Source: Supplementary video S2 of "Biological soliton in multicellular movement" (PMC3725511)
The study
The authors grow the social amoeba D. discoideum with bacteria on agar and film what the cell population does once the food has run out. Starved wild-type cells normally gather by chemotaxis to cAMP and develop into a fruiting body. The authors compare the wild-type parent XP55 with mutants isolated as lacking chemotaxis.

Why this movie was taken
It is the mutant counterpart of a wild-type movie. It shows the non-chemotactic mutant KI-5, with no added drug, after exhaustion of its food, Klebsiella aerogenes. By the general methods, cells were grown on a 1/3 SM agar plate and filmed at 21°C with a digital stereoscopic microscope. There is one panel and no fluorescent marker; the image shows the relief of the cell layer. The recording covers 9 h in 36 s of video (361 frames, about 1.5 min apart). The exact delay between food exhaustion and the first frame is not stated. No clock or scale bar is printed.

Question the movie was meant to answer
How does a population of KI-5 cells behave over the hours after its bacterial food is exhausted, and does it show any collective organisation or movement?

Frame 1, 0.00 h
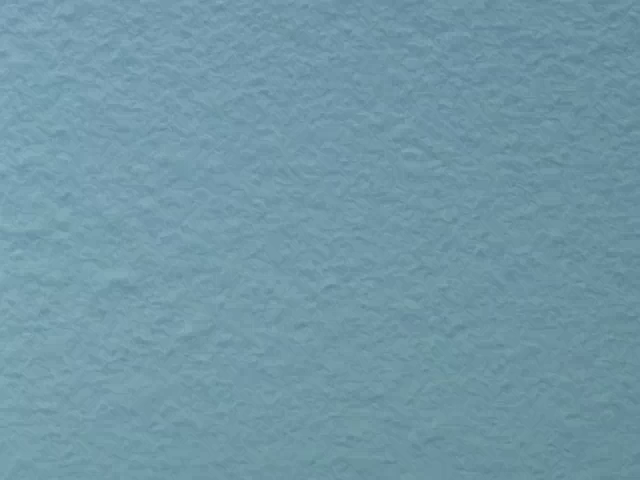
The system is a lawn of Dictyostelium amoebae on agar, single cells that have eaten the Klebsiella feeding them and must now live on their reserves. In wild-type cells, starvation switches on developmental genes, including those for the cAMP receptor cAR1, adenylyl cyclase A and secreted phosphodiesterase. Cells then relay cAMP pulses, crawl up the passing waves by extending actin-rich fronts, and adhere to one another in streams that build mounds and finally fruiting bodies. KI-5 was isolated as lacking chemotaxis, so this central route to gathering should be closed. The film asks what remains: whether motile, starving cells that touch and possibly adhere stay scattered, or organise through some cue other than a diffusing attractant.

At the start, the population forms a continuous, nearly uniform layer. Oblique relief shows only fine, irregular bumps, probably small groups of cells or local differences in layer thickness, as individual amoebae are not clearly resolved. No aggregation centres, streams, mounds or aligned bands interrupt it, so cell density appears roughly even and no collective order is evident. That fits an early starved state, but wild-type cells before aggregation could look similar, and one still frame cannot show whether these cells are moving.

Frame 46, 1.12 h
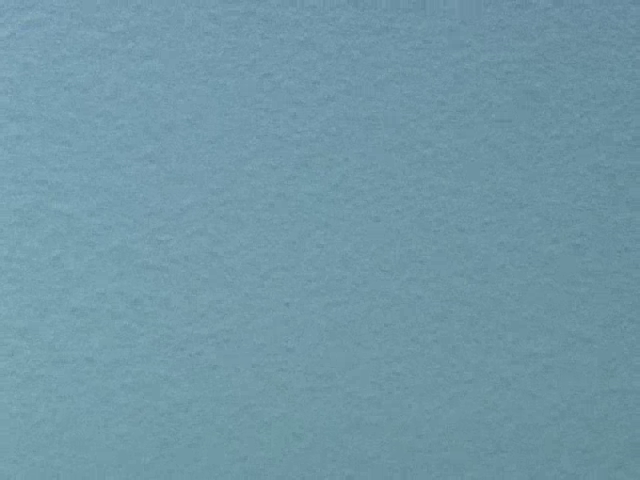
The KI-5 cells remain a continuous layer through the first hour, with no centres, streams, bands or clearings, but the layer is already moving and it is levelling out. Its small bumps, probably knots of a few crawling cells, drift in all directions at one similar pace, covering about their own width every ten minutes. As many head one way as the opposite way, so the cells are motile but share no direction.

The broader bumps flatten steadily. Video refreshes sharpen the picture every 0.30 h, but comparing only those equally sharp frames, the broad relief falls by about a third by 0.90 h while the finest grain falls by less than a tenth. Poorer encoding or focus would blur the fine grain first, so cells are probably spreading out of small piles, perhaps as the last bacteria go. The lack of gathering does not yet reveal the chemotaxis defect, because wild-type cells usually starve for several hours before cAMP streaming, and the delay before filming is unknown.

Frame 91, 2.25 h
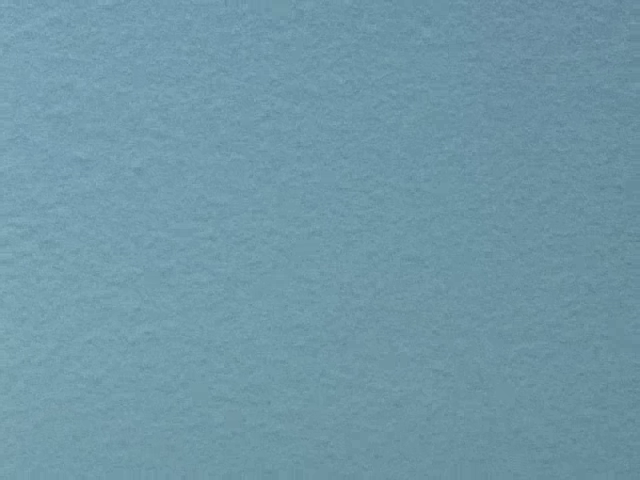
The KI-5 population stays a continuous, unaggregated layer through 2.25 h and passes through its smoothest state, with no centre drawing cells in, no streams and no bare ground opening behind departing cells. The brief crisp views, including the one at 1.50 h, are video refreshes that recur every 0.30 h, not bursts of cell activity. Compared at those refreshes, the broad relief reaches its lowest level at about 1.5–1.8 h and has just begun to rise again by 2.10 h, so the levelling of the first hour was real and is now ending.

The surface shows short, irregular ridges, perhaps small groups of touching cells. They still drift both ways at the same pace as before, but they lose their identity sooner, within about 20 minutes. Cells are therefore crawling, while their groups are small and short-lived. Any contacts have not produced long-range order, and the quiet layer does not yet separate the chemotaxis defect from an early stage of starvation.

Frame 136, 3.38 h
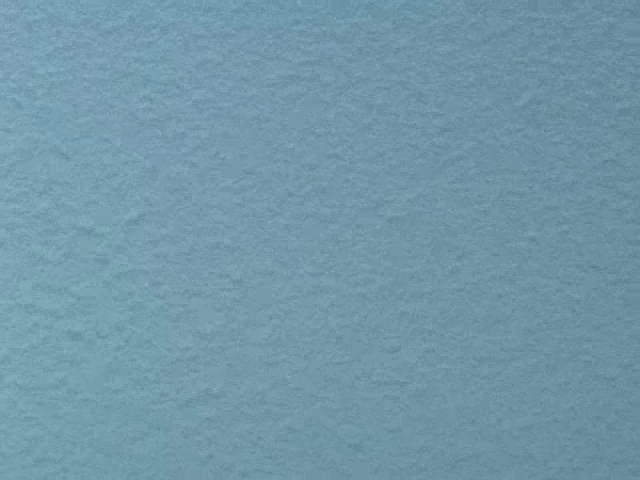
The KI-5 cells still form a continuous layer with no centres, streams or long bands, but its surface is coarsening. Compared only at the video refreshes, which recur every 0.30 h, the relief at 3.30 h is about a fifth stronger than at 2.10 h, with short ridges and small raised patches across the lawn. It grows at every refresh, so encoding cannot account for it.

The likeliest cause is local. Crawling cells that meet and stick, as starving Dictyostelium cells do once adhesion proteins appear, would pile into small ridges without any distant attractant. The patches are also becoming more lasting: many now keep travelling recognisably for 20 minutes or so, at the same steady pace as the first bumps. They head in opposing directions in equal numbers and leave no bare agar between them, so groups are forming and moving, but neighbours do not yet share a heading.

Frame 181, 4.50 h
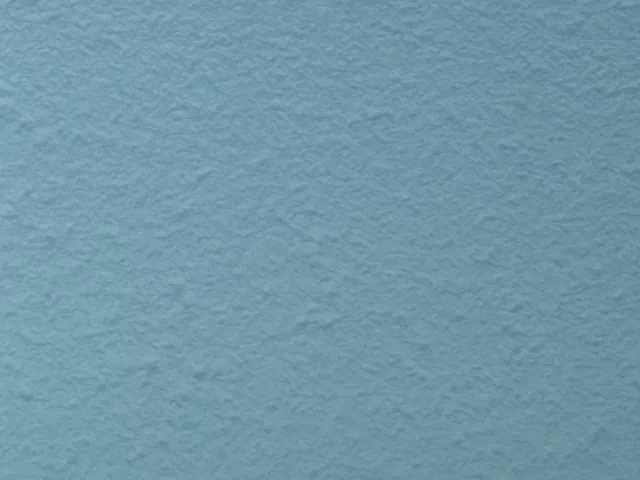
The KI-5 cells remain a continuous, unaggregated layer halfway through the film, but their local groups are growing broader and longer-lived. Between the video refreshes at 3.30 and 4.50 h, the broad relief rises by about another fifth. The clear view at 4.50 h shows short, wavy ridges at mixed angles that sometimes touch, with none joined into a long band or advancing front.

Some of these groups can now be followed for half an hour or more. Each travels in a nearly straight line at a steady pace, about 15% of the field's height per hour, and groups with opposite headings move past one another in the same part of the lawn. The cells are therefore already moving collectively on a small scale, probably because those in contact share a heading. Neighbouring groups have not yet taken a common direction, and no centre is drawing cells in.

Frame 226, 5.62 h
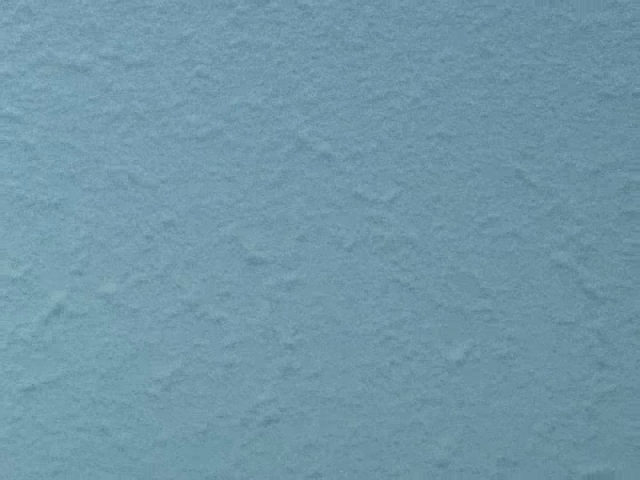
The KI-5 cells now collect into larger, discrete groups that stand out from the rest of the layer. From about 5.05 h, separate raised clumps and short oblique ridges become more distinct, and by 5.62 h they are clearly set off from smoother stretches of lawn. This builds through several of the 0.30 h video refreshes, so it is not encoding; it carries on the coarsening seen since about 2 h.

Without chemotaxis, the simplest explanation is that crawling cells collide, adhere and pile up, with the smoother areas perhaps thinned as cells join the ridges. The pattern changes between views chiefly because the groups travel. Individual clumps and ridges keep their identity for tens of minutes and move at the same steady pace as the smaller groups before them, some toward one edge and some toward the opposite one. Starved Dictyostelium cells can follow a neighbour they touch, which would turn a clump into a moving group, but that is a guess here. No centre or stream has formed.

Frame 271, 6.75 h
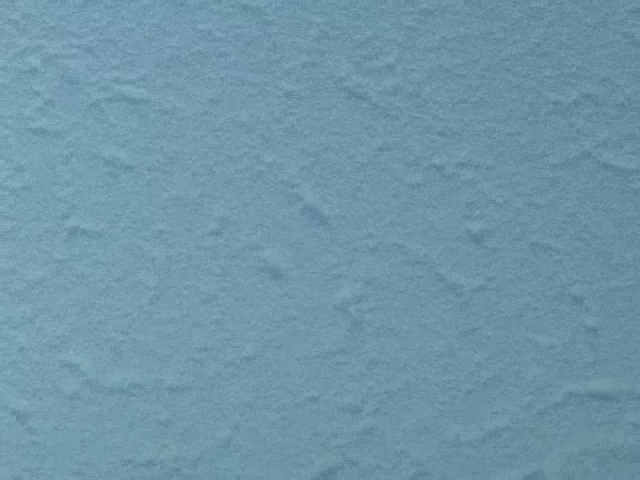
The KI-5 cells are now organising into longer groups that last and travel. Thin straight or gently curved ridges sharpen after about 6.2 h, and several can be followed for an hour or so; one that came into view at the lower edge at about 5.7 h is still advancing. They shift broadside at a steady pace, about 15% of the field's height per hour, much as the small clumps did earlier. Two ridges near the lawn's middle drift roughly the same way, while others nearer the edges of view advance in nearly the opposite direction.

A chemotactic stream would instead carry cells along its length toward a centre, and none has formed. Relayed cAMP waves would also normally sweep past far faster. Probably each ridge is a local pile of cells whose contacts align their crawling, perhaps by cells following neighbours they touch. Headings across the lawn are mixed, though slightly more of the groups now head toward the upper edge. Single cells are unresolved, so a ridge could travel with its cells or pass through them by recruiting cells ahead and shedding others behind.

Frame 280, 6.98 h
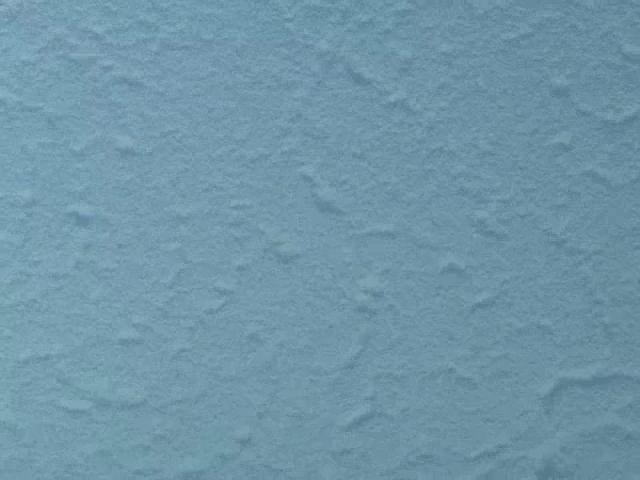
The KI-5 groups keep moving as coherent units, and their headings still differ, which rules out drift of the whole lawn. Over 14 minutes the short ridge in the lawn's middle advances broadside by roughly its own thickness while keeping its slant, and a clump beside it moves much the same way. A low ridge on the opposite flank shifts slightly the other way, so no single cue is steering them all.

The long ridge near the lawn's lower edge also advances, and its leading part becomes more arched as one end bends back. Uneven speed along the ridge could do this, perhaps because cells are thicker or better aligned in the leading stretch, but that is a guess. No stream or centre forms.

The finer texture that appears everywhere at 6.90 h is another of the regular video refreshes, not a change in the cells.

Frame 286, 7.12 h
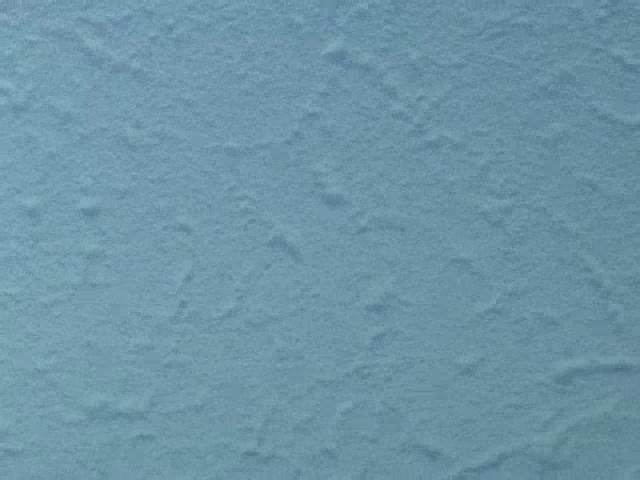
The KI-5 cells are still remodelling their moving groups, lengthening some and losing others within eight minutes. Near the lawn's upper edge, separate clumps join into one slanted ridge by about 7.05 h, and a clump near the middle draws out into a short ridge. Cells probably join end to end as groups touch and adhere, though recruitment from the layer between them would look the same.

The long ridge near the lower edge creeps on broadside, but its trailing, bent-back end shortens steadily and is nearly gone by 7.12 h. Its cells may have caught up with the leading part or dropped back into the lawn; the latter would suit a group that both gains and sheds cells. Behind it, a second ridge becomes longer and more continuous.

Several small ridges nearby also fade, most sharply in the last view, where encoding may exaggerate the loss. Headings remain mixed, and no stream or centre has appeared.

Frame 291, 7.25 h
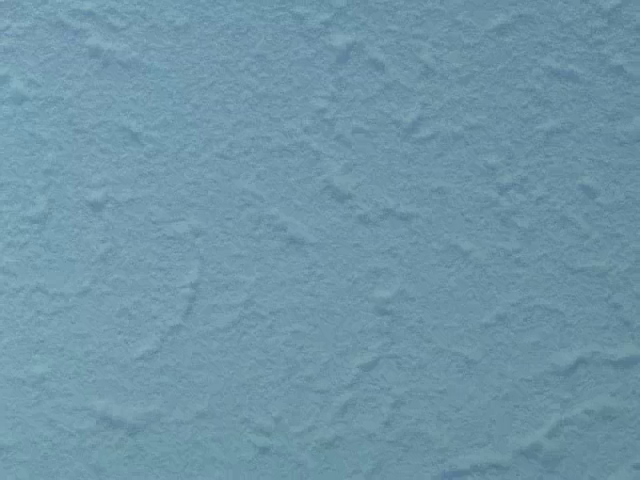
The KI-5 cells are still turning local clumps into longer moving groups. The clearest gain is beside the middle of the lawn, where short, separate segments become one long curved ridge that edges toward its convex side. Another video refresh roughens the whole lawn at 7.20 h, but this arc grows more continuous afterward, as the fine texture softens again, so the joining is probably real. Cells may link up as neighbouring groups touch and adhere, or be recruited from the layer between them.

The slanted ridge in the lawn's middle looks weaker against the refreshed texture, yet it stays in place in its own steady advance and remains well above the background, as does the neighbouring group. Both therefore persist, and a ridge that looks faint for a few minutes need not have dispersed.

Near the lower edge, the leading ridge advances broadside and the one behind it remains long, both heading the same way. Headings elsewhere are still mixed, with no stream or centre.

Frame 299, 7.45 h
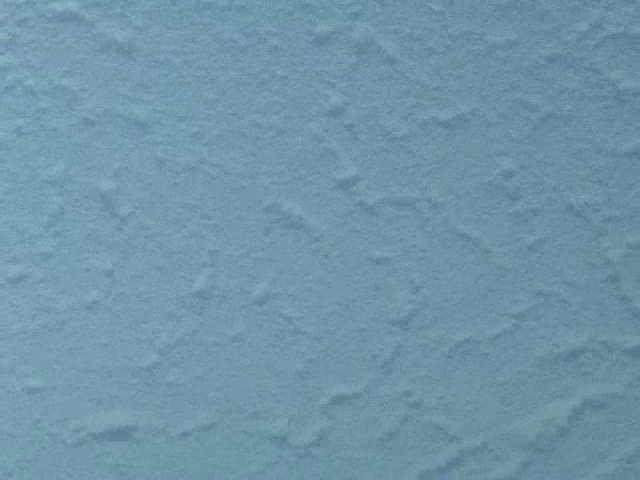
The KI-5 groups change their outline as they travel but mostly keep their course. The long arc beside the lawn's middle holds until about 7.30 h, then gaps open and it shows as separate clumps by 7.45 h. Those clumps stay in line and keep moving toward the arc's convex side at the same pace, so the group has thinned in places without dispersing. The upper of the two large ridges near the lower edge also softens as it advances.

Ahead of that softening ridge, a faint arch loses one arm while the other draws out into a long, slanted ridge. Cells may be recruited from the layer, or short groups may be joining end to end. The ridges here lie roughly parallel, so neighbouring groups may be sharing an alignment, though not across the lawn.

The slanted ridge in the middle is distinct and still advancing. Continuous outline is therefore a poor guide to a group's survival: cells can be unevenly piled along a front while the front as a whole keeps its heading. No stream or centre forms.

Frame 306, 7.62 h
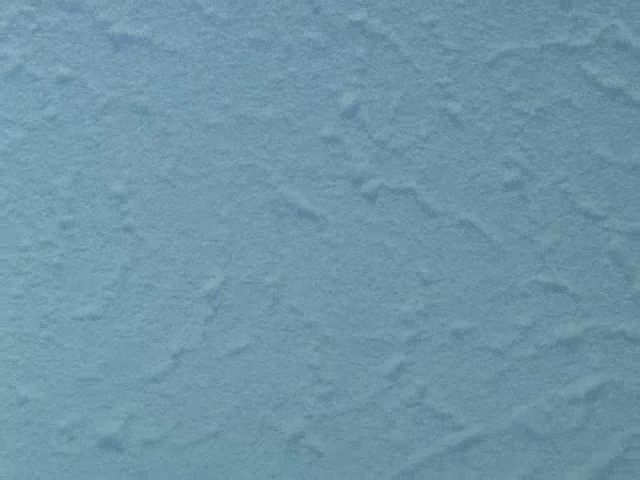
The KI-5 groups are linking end to end in some places, so alignment now extends over longer stretches of the layer. Beside the middle of the lawn, two ridges separated by a gap at 7.45 h become one wavy ridge by 7.50 h. The link outlasts that moment's video refresh and is still there at 7.62 h, after the joined group has edged broadside. Its cells probably adhered where the ends met, although recruitment from the layer could also have filled the gap.

Near the lower edge, the two large ridges remain separate fronts, one following the other on the same heading. The leading one, which has crossed this part of the lawn since about 5.7 h, is distinct again. In the one behind it, a gap opens between two nearly collinear halves, and a short slanted group ahead touches it near that gap at a steep angle by 7.62 h. This contact may be what interrupts the front. A third ridge follows from the edge. The slanted ridge ahead of them breaks into short pieces.

New long ridges also stand out near the upper edge, at differing angles. Order is still regional, with no stream or centre.

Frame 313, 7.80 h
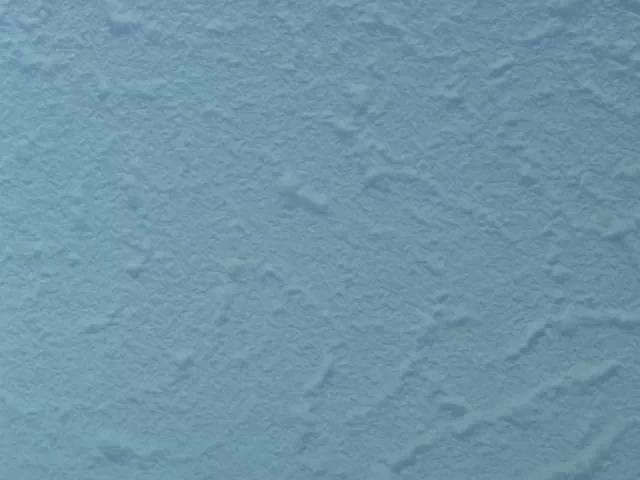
The KI-5 fronts near the lower edge keep travelling one behind another, and this region is now the most ordered part of the lawn. The two halves of the middle front reconnect into one continuous ridge by about 7.80 h while it advances broadside, even though a steeply angled group still touches it from ahead. The leading front, present since about 5.7 h, now shows as a long, bent ridge. Its slanted arm sharpens from about 7.75 h where a smaller group travelling the opposite way runs into its lower end, so part of that arm is probably two groups overlapping. With the third front behind, these ridges lie roughly parallel and head the same way, perhaps because contact aligns their cells, though a shared local cue is not excluded.

Beside the lawn's middle, the far half of the recently joined wavy ridge becomes faint by about 7.70–7.75 h, leaving a short arch prominent, but a thin line still marks it. The slanted ridge nearby advances at the usual steady pace. No stream or centre appears.

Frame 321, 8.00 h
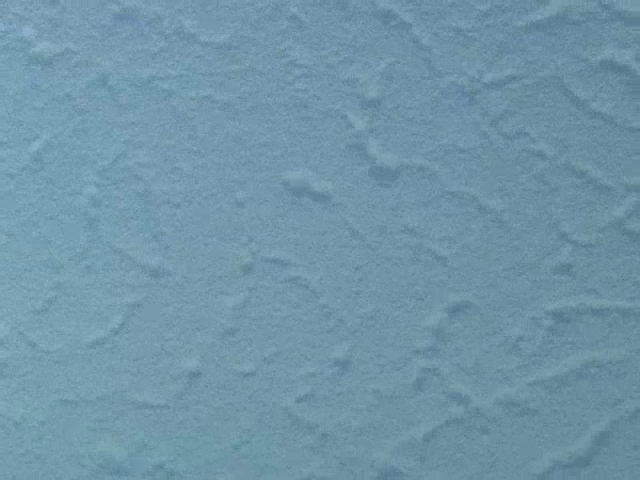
The KI-5 groups near the lower edge are running through and past their neighbours as they advance. The long front, in contact with the steeply angled group ahead since about 7.6 h, advances broadside with a crowded, weaker-looking patch where they touch. Cells there may be merging, exchanging neighbours or crossing; which of these occurs is not yet visible.

The bent ridge ahead seems to lose its slanted arm from about 7.92 h, because the group coming the other way now separates from it on the far side. The pieces of the next ridge onward likewise draw apart into two hooks with different headings. These losses of parallel order therefore look less like contacts failing than like groups with different headings overlapping and then separating.

Beside the middle, the faint far half of the wavy ridge is plain again by about 7.88 h as a long, bent ridge, which thickens at its bend where a row of clumps moving sideways meets it. Cells probably pile up at that meeting point. More curved ridges stand out elsewhere, though fading video texture helps reveal them. No stream or centre forms.

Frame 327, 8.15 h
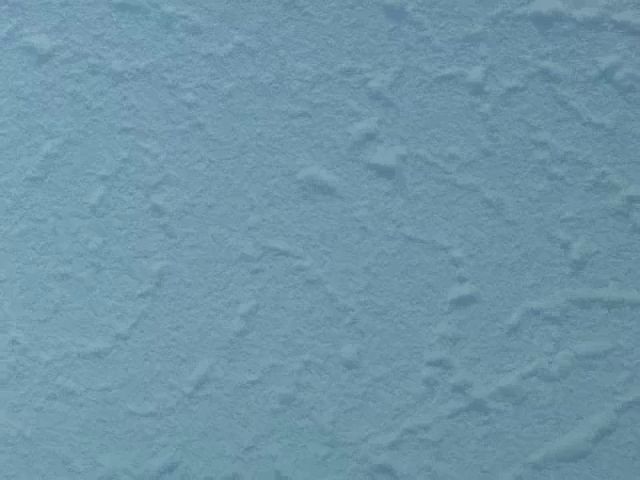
The KI-5 groups are still forming fronts in some places and compact clumps in others, and several of the clumps sit where two groups meet. Near the lower edge, the bent ridge shows a slanted arm of its own again from about 8.03 h, now clear of the smaller group that passed through it. That group travels on as a round lump and approaches the long front behind. On the opposite flank, a short ridge links with a nearby clump into a long, shallow arc. Both changes begin before the 8.10 h video refresh, so they are probably real.

The long front stays in line and keeps its pace through its other collision, with clumps still crowded around the contact point. The meeting has not turned or stopped it, but whether cells merged or crossed there remains unresolved.

Beyond the bent ridge, one of the two hooks contracts into a compact clump by about 8.08 h, while the other breaks into small pieces. The bend beside the middle also becomes a thick clump, where the sideways-moving row of clumps overlaps the advancing ridge. Overlap may therefore explain some rounding up without any change in adhesion. No stream feeds these clumps.

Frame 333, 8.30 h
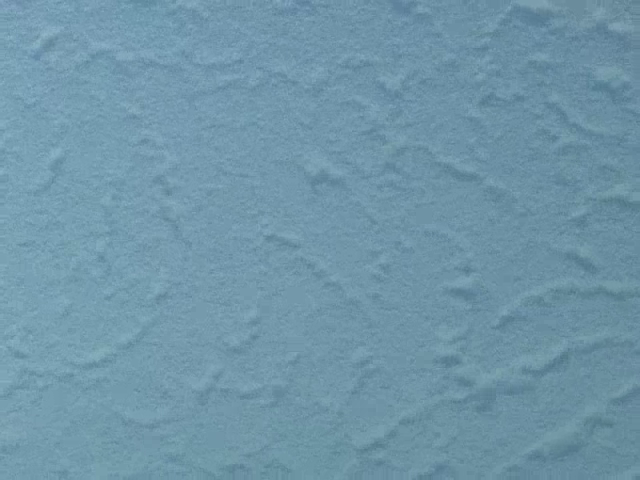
The KI-5 groups are separating again after several encounters, and their fronts look smoother for it. Near the lower edge, the two arms of the bent ridge join by about 8.20 h into one smooth arch, whose slanted end keeps lengthening. The round lump that came through the arch meets the long front at about 8.15–8.20 h and disappears into it, while the front advances without slowing. The front looks more even afterward, though fading video texture exaggerates this, and clumps at its other contact point weaken or persist beside it. Whether the lump's cells stay in the front cannot be told yet.

Beside the middle, the compact clump shrinks from about 8.20 h as a long slanted ridge extends next to it: the ridge moves on from the row of clumps it had overlapped. A clump ahead of the arch stretches into a short ridge. Rounding up is thus reversible, and in the first case probably reflected two groups superimposed. One clump stays compact.

The shallow arc on the opposite flank advances the other way, so order remains regional, without streams or a centre.

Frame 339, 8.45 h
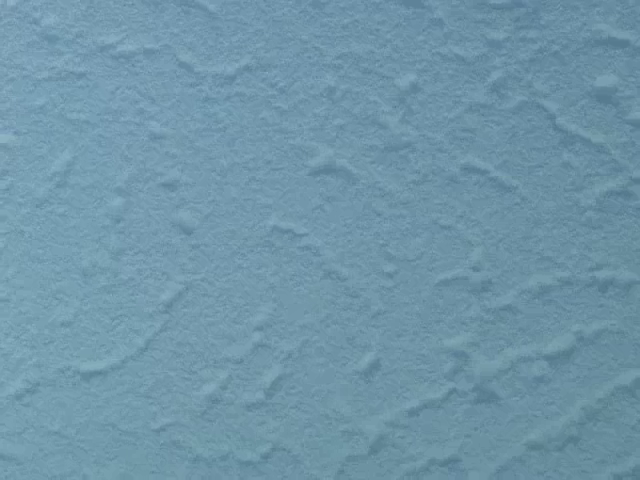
The KI-5 groups are colliding and passing as they travel, most clearly near the upper edge. There a slanted ridge coming from the corner meets another heading the opposite way; from about 8.30 h they close up, and by 8.45 h they lie on top of each other as one long, bold ridge. Whether this is a lasting merger cannot be told yet.

Near the lower edge, the two halves of the long front look offset around a broad raised patch at the contact point by 8.40 h. That view is a video refresh, but the patch remains at 8.45 h. Cells have probably piled up there, yet both halves keep advancing at their former pace. A lump now lies behind the front where the round one entered it, so that group has probably passed through.

The ridge behind draws out into a straighter, more continuous front, whereas the arch ahead flattens and looks broken where a weak group crosses it. On the opposite flank, the shallow arc links with the clump at its upper end by about 8.38 h, before the refresh, and edges toward its convex side. Beside the middle, the slanted ridge keeps its upper end while its thin far part fades. No stream or centre forms.

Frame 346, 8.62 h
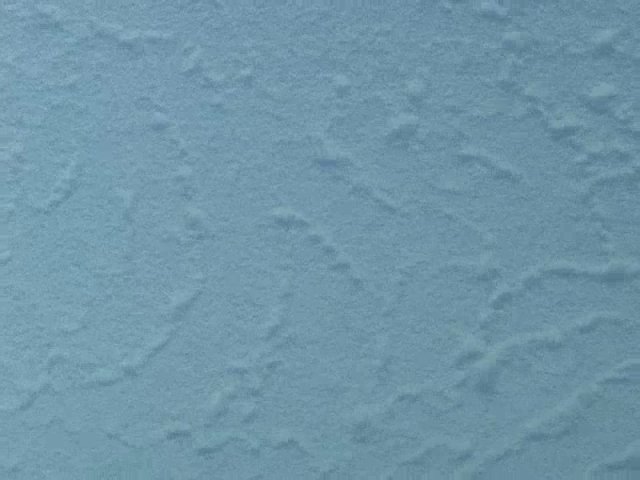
The KI-5 fronts near the lower edge keep advancing through their collision. The two offset halves of the long front look realigned by about 8.55 h, taking in the nearest part of the clump crowded ahead, and a faint lump remains behind the contact point. Probably some colliding cells joined the front while others were left behind or passed through; single cells are unresolved, so both may occur. The arch ahead, broken-looking at 8.45 h, reconnects over the same minutes and also moves forward. Fading video texture helps reveal both lines but cannot explain their movement.

Near the upper edge, the bold ridge made by two opposed groups becomes lumpy and breaks into clumps by 8.60 h. The pieces lie on the two original courses and are moving apart, so the groups are probably separating after crossing, not dissolving. The compact clump between the middle and lower edge fades. Beside the middle, the slanted ridge regains its far part, but as a row of beads, perhaps cells only loosely linked. The arc on the opposite flank still moves its own way, without streams or a centre.

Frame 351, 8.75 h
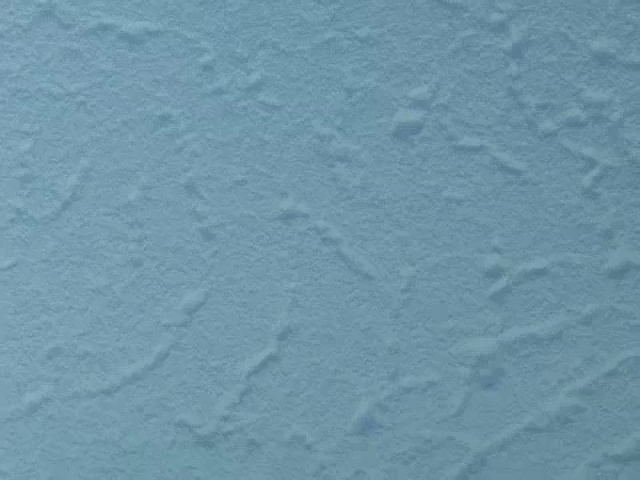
The KI-5 groups keep travelling, but the lower-edge fronts are less cohesive than I said at 8.62 h. The 8.70 h video refresh shows the long front still offset around its broad raised patch, and the arch ahead as clumps and a short ridge with only a faint connection. Both looked broken at the 8.40 h refresh too, so their intervening repair was probably exaggerated by video smoothing. Piled cells probably still interrupt the front, where a group moving sideways crosses it. The ridge behind has met no such obstacle and advances as a long, nearly unbroken line.

Between the middle and lower edge, separate clumps link by about 8.68 h, before the refresh, into a straight slanted ridge. They lie on the course of the arc that broke into clumps at 7.45 h and have kept its pace since, so the same group has probably filled in again, by recruiting cells or spreading its piles. The beaded ridge beside the middle also becomes smoother, while its neighbour fades. Near the upper edge, the two groups that collided draw further apart. The opposite-flank arc edges on convex side first, though a gap opens below its upper clump. No stream or centre forms.

